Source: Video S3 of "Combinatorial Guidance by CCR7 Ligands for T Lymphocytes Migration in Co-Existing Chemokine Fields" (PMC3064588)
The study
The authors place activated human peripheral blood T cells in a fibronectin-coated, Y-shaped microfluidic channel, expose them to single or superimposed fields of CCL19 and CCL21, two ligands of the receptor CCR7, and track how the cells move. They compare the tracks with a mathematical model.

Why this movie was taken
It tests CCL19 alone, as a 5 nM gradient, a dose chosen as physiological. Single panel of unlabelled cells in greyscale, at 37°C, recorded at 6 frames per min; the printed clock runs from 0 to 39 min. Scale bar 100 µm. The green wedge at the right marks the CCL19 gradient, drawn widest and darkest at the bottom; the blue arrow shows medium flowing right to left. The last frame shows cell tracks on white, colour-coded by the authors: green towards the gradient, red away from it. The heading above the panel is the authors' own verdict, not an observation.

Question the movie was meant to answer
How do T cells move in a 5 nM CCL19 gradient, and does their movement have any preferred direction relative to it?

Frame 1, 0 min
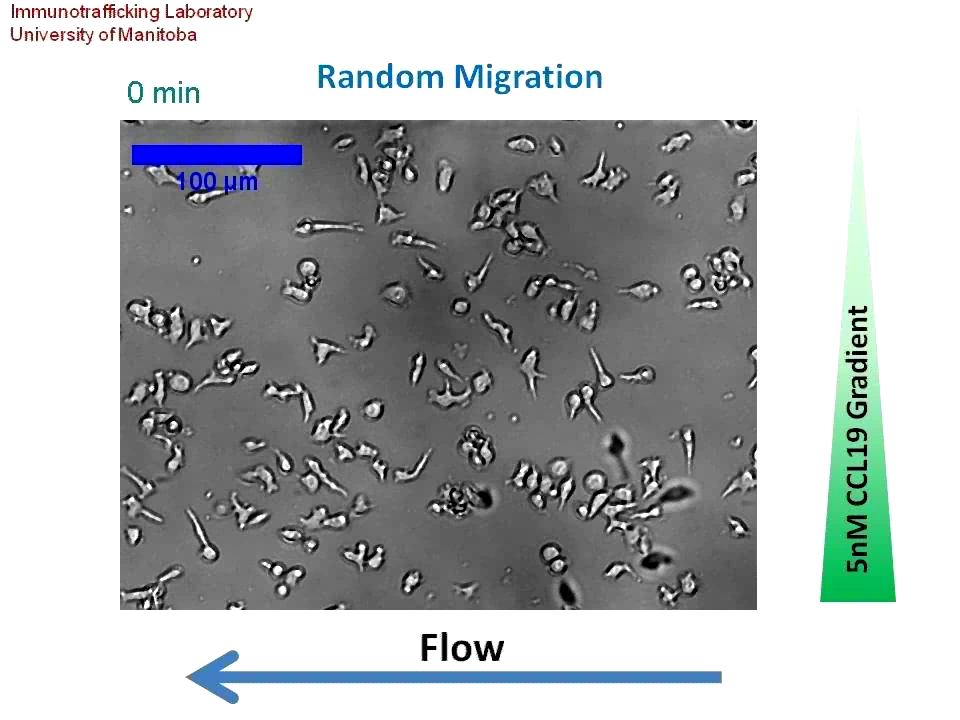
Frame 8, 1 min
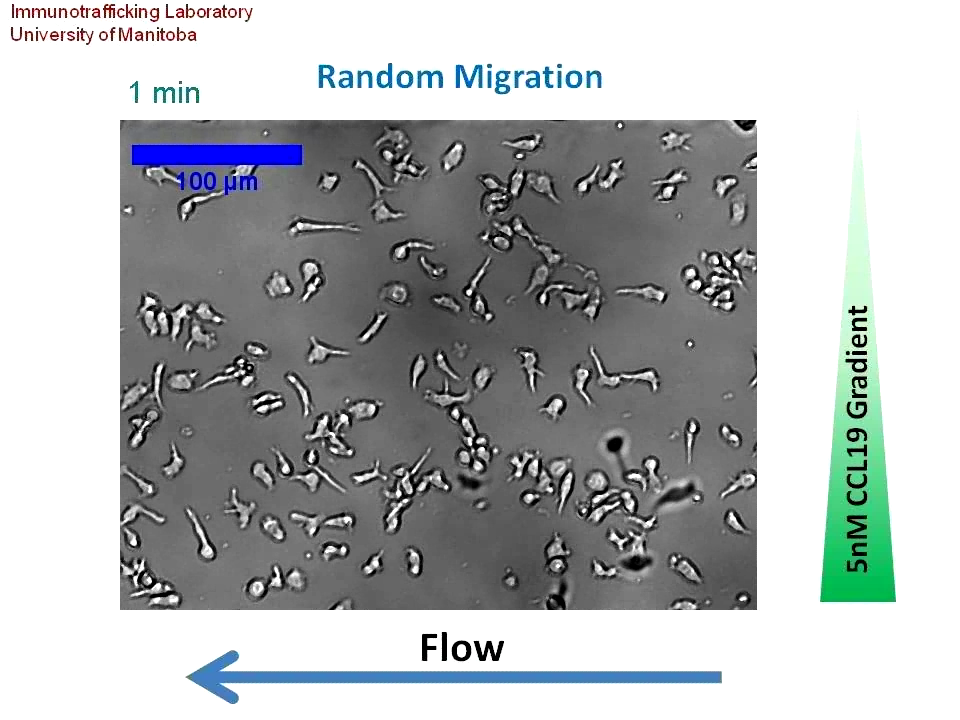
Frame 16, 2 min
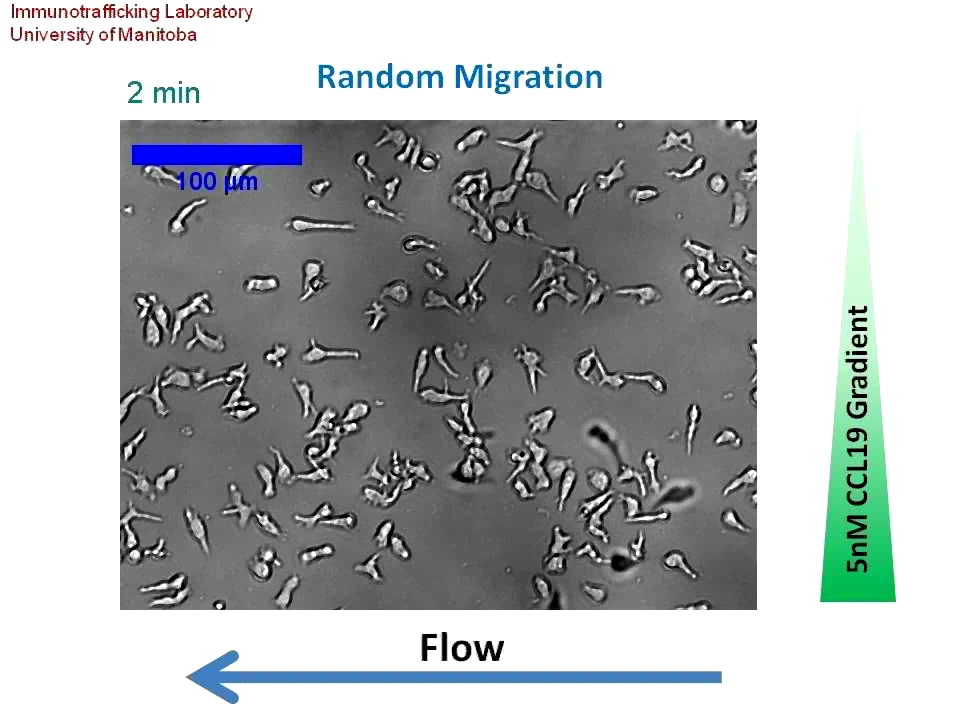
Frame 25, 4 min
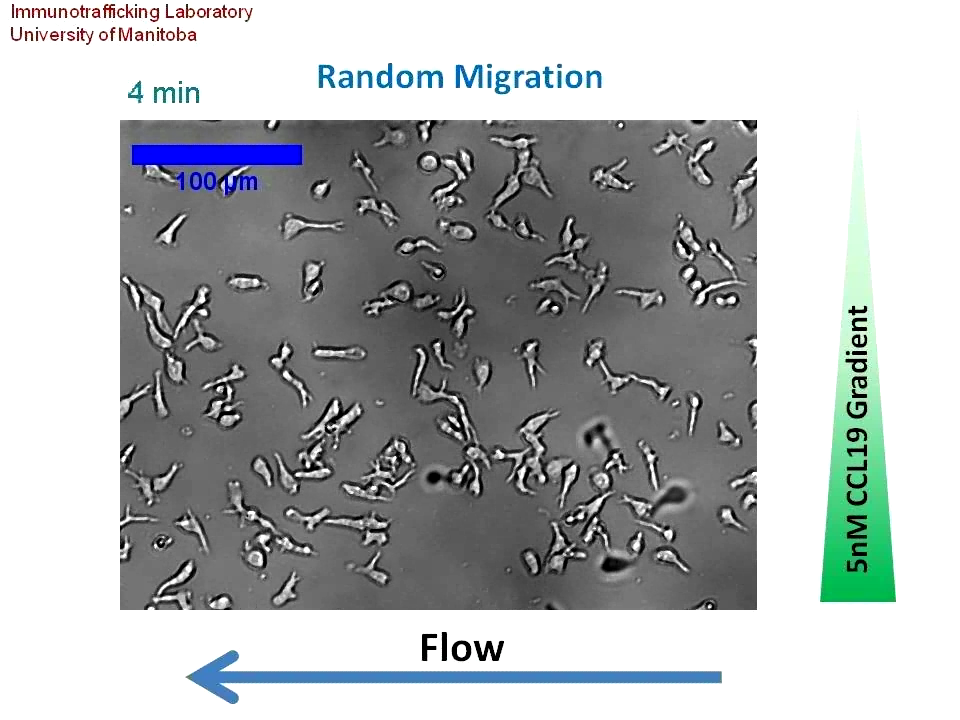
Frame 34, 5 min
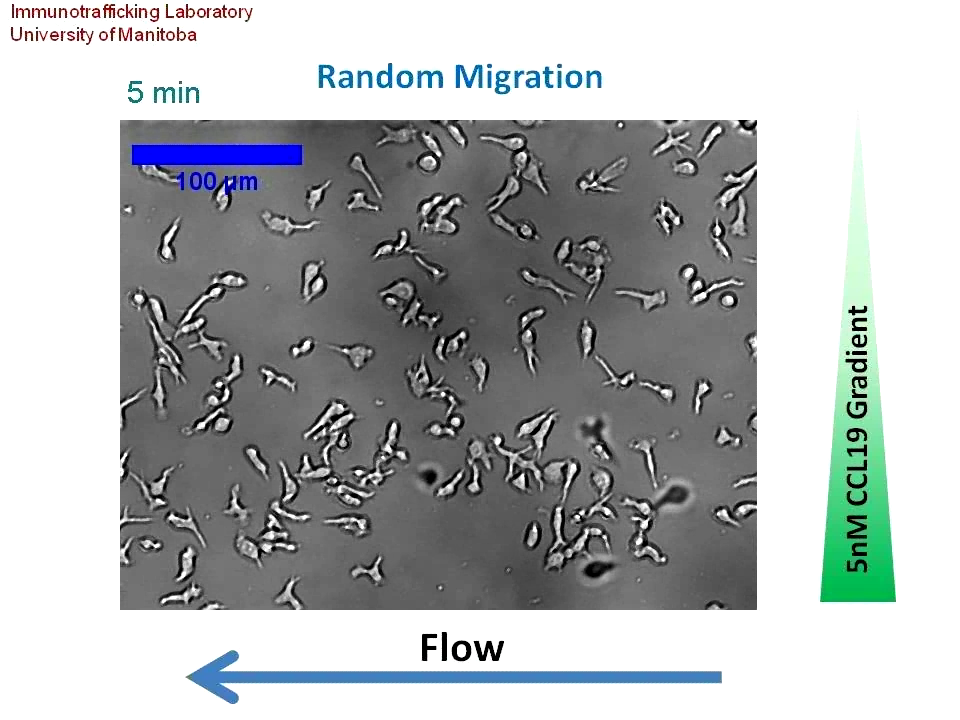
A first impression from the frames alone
T cells stop crawling by rounding up in place and stay attached under flow. Early frames show mostly elongated, branched or tailed cells. From about 13 min more and more small, smooth, round cells appear, and many hold exactly the same place until the end despite the flow. The population's pace falls by about half (notes: 3.2 to 1.7 µm per min). Detached cells should wash away, so these cells seem to lose polarity while keeping some grip, which points to a change in protrusion or contractility more than to simple loss of adhesion. Prolonged CCR7 stimulation with desensitisation, imaging stress or medium changes could each cause it. The notes report similar slowing in the uniform CCL21 movie, so CCL19 is probably not the only cause. Any steering index averaged over 39 min mixes two motility states.

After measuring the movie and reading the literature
Crawling T cells round up and stall
From about 10 to 18 minutes into filming, many crawling human T cells pull themselves into balls and stay put, so a mostly crawling field becomes roughly 40-50% round, although some cells later crawl again and the movies cannot tell us why.

The cause cannot be tested here: there is no chemokine-free, CCR7-blocked or repeat movie. What follows is mainly about behaviour.

In the 5 nM CCL19 movie, T cells start elongated, branched or tailed. Later many are smooth balls that sit still. A ring detector counts about 21 round outlines per frame at first and 59 at the end, rising steeply at 10-19 min, while the estimated cell number falls from about 134 to 114. A separate shape measure on isolated cells agrees, from 0.08 to about 0.5.

Tracing 44 distinct starts backwards, 20 show a crawler shortening into a ball, 10 were already round, 2 are divisions, 7 are false detections and 5 are unreadable. So rounding of attached crawlers is directly seen, but not for every counted start, and the late round share is nearer 43% after correction. Round cells wander a median 3 µm, and 53 of 114 episodes last at least ten minutes. The state is partly reversible: 63 of 114 episodes end early, and about 9 of 24 viewed ends are cells regaining shape and leaving. 'Stop' should read 'stall'. Speed falls from 4.95 to 2.4-2.8 µm/min, mostly because more cells are stalled, though the first bin (3.89) was slower than the second.

Other movies give a mixed answer. The 100 nM CCL19 gradient repeats it (5 of 12 traced starts). Uniform CCL21 does not clearly do so: its detector count rises, but only 2 of 12 traced starts become balls, although its cells also slow. In the mixed-ligand movies round cells are common early, in S5 from the first frame. This leans towards CCL19, but starts in S3 do not follow the gradient (43% in the half holding 42% of cell area), and each condition is one movie. I put a general loss of polarity under chamber conditions slightly ahead of CCR7 desensitisation. Staying put says little about grip, since my estimate of drag at 0.2 µL/min is only piconewtons.

The paper does not report this. Figures 3, 4 and 5 average whole tracks, and Methods say only migrating cells were tracked. The published index and speed describe cells that kept moving. That does not overturn the authors' finding on direction, but limits 'maintain similar migration speeds' to those cells.

Round and polarised T cell states are already known (PMC10562802). What is left is a modest, unreported case and a caution about track selection.

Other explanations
(1) CCR7 desensitisation or prolonged CCL19 signalling, about 30% (raised after). For: ball rounding is clear in the two CCL19-only movies and weak in CCL21-only S2; the paper says CCL19 but not CCL21 robustly desensitises CCR7. Against: no dependence on position in the gradient, though a cell saturated everywhere would look the same; S5 with uniform 5 nM CCL19 is already round at frame 1, so timing differs; one movie per condition, donors unknown. (2) A step change in the chamber (temperature, pH, pump), about 10%. For: starts cluster around 13-18 min, then level off. Against: starts occur throughout. (3) Light stress or decline, about 10%. Against: round cells stay smooth and bright and about 9 of 24 viewed ends regain shape. (4) New arrivals, <5%: counts fall; at most 1 of 44 starts is a candidate. (5) Division, small: 2 of 44. (6) Focus or detector artefact for the S3 rise, <3%: individual cells are followed through the change, though 7 of 44 starts are false detections.

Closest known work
PMC10562802 (opened by passages): nearest. T cells switch between round quiescent and polarised states, scored by eccentricity, with finite polarisation episodes and intermittent adhesion. Differs: naive cells, CCL21 or serum. PMC8033042 (opened by passages): human T cells with CCL19 under agarose, mainly chemokinesis, track number, speed and straightness over hours. Differs: confined, no rounding in place in the passages read. PMC3064588 (source, opened): same cells, no time course. PMC13590099 (abstract opening only): CCL19-linked stable CCR7 internalisation in T cells, a mechanism lead. Left as new: only the net build-up of stalled round cells within 20 min in activated T cells in CCL19 under flow, and that the paper's tracks leave them out.

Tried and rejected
Repeated frames (only after recording ends). New arrivals as the source (counts fall). Downstream washing of round cells. Position in the gradient, normalised to cell area: no effect (43% versus 42%). S2 as a clear repeat: withdrawn after tracing starts (2 of 12). 'Most starts are crawlers': withdrawn, 20 of 44. First multi-movie tracking run returned nothing, rerun in checks. S1, S4 and S6 isolated-cell tracks are too few for speed claims.

